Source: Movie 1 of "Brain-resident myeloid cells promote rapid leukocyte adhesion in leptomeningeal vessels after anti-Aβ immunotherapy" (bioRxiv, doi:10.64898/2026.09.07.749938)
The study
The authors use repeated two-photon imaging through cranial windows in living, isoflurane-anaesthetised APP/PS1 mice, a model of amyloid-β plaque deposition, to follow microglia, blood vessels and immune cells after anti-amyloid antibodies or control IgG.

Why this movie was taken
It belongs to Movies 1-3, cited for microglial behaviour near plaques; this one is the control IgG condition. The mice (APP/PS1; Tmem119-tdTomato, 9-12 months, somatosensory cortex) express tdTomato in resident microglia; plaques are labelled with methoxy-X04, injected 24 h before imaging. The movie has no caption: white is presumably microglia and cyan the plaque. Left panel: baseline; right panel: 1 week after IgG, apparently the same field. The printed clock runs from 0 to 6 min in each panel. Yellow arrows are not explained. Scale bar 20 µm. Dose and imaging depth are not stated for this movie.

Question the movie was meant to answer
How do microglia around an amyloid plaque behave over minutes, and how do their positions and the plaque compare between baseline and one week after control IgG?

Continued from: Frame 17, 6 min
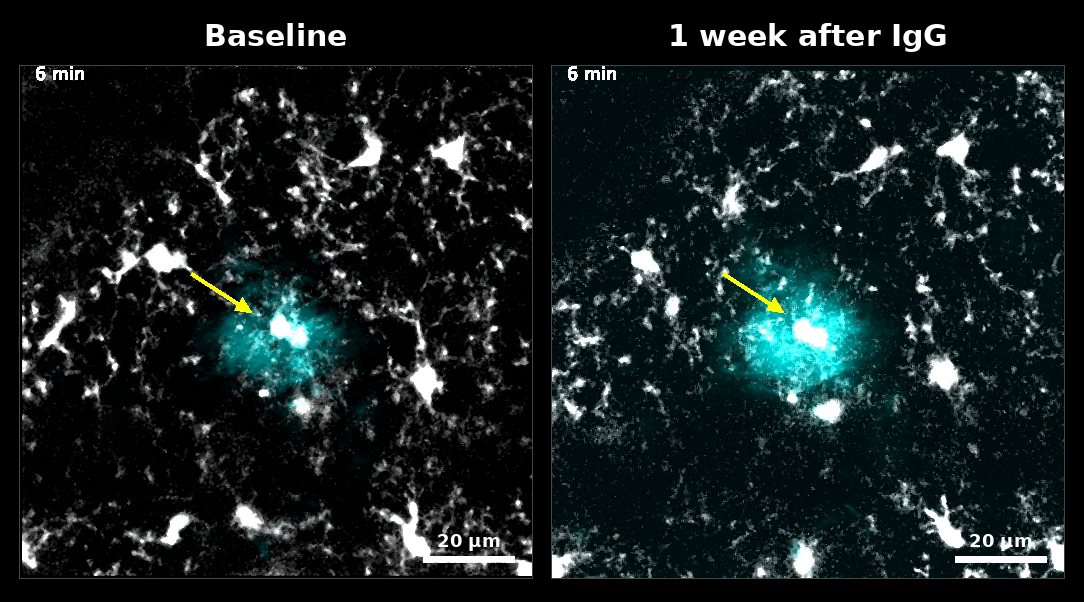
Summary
Cortical microglia keep their somata in place while fine processes sample the tissue; in other work, amyloid-associated microglia instead cluster on and wrap the plaque. Here the clock ran 0-9 min, not 0-6, and was then replayed twice, so each session contains ten independent time points. At baseline, the curved soma above the plaque lost most of its thick plaque-facing arm by 2 min. Its straight branch kept one track throughout, was faint at 3-4 min, reached about 10 µm at 5-6 min and shortened by 7 min. The flanking cell's arched process was already present at the start, was clearest at 4-5 min and broke up by 6 min. After one week, the neighbouring soma was bridged to a nearby body at 2 min and had largely lost the strand by 3-4 min, and a new bright tip appeared at the plaque's lower margin from 6 min and strengthened to 9 min. These changes fit actin-driven remodelling. However, detectable tdTomato signal fell by a quarter to a third in both sessions while methoxy-X04 did not, so bleaching or depth change contributes. In both sessions, the two-lobed body, the plaque-edge body and the methoxy-X04 outline stayed in place, without visible soma recruitment or clearance.

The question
The movie answers partly. Over minutes, somata stay put in both sessions while process outlines change; a single two-dimensional view cannot give reliable rates. Comparing the 0 min panels, the two-lobed body and plaque-edge body lie within about 2 µm of their baseline places, and most matched somata within 3-7 µm, largely in one direction as expected from tissue warp. The neighbouring soma does not match: the nearest candidate is displaced about 9 µm, roughly 6 µm farther from the plaque centre, and could be that cell, the smaller body once beside it or another cell. Two somata well beneath the plaque are missing and one unmatched soma is present. In healthy cortex about 5% of microglia move over a day [PMC10629543], so some change over a week is unsurprising. The plaque keeps its location and approximate extent (about 20 and 21 µm across at half maximum). It looks brighter, but the raised background and new labelling prevent calling this growth. Microglial signal covers a similarly small part of the plaque before and after IgG. In one companion aducanumab field, microglial signal fills much more of the marked plaque area after a week, but single fields cannot establish a treatment effect.

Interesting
1. The two-lobed body, plaque-edge body and small punctum keep their arrangement across the week, while some surrounding somata do not match. Amyloid adhesion may anchor microglia. Confidence is moderate for the arrangement and low for cell identity and mechanism; photoconverting single cells and comparing TREM2-deficient mice would test both.

2. After a week, a new bright tip grew on the plaque side of the small punctum from 6 to 9 min while most other microglial signal dimmed. A plaque-associated cell may be probing the fibril edge even without anti-amyloid antibody. Confidence is high for the local gain and low for growth over entry from another depth; fast z-stacks would separate these.

3. After a week, matched somata have shorter, more broken arbors from 0 min onward. This could be altered surveillance, but depth or signal differences are equally plausible. Confidence is low that it is biological; matched z-stacks with vessel landmarks, repeated in uninjected mice, would separate these.

4. The tissue beneath the plaque contains few microglial branches in both sessions. A vessel, a local gap between microglial territories or optical shadowing could explain it. Confidence is fairly high for the sparse signal and low for the cause; a vascular dye, an independent neuropil label and post-mortem IBA1 staining would distinguish them.

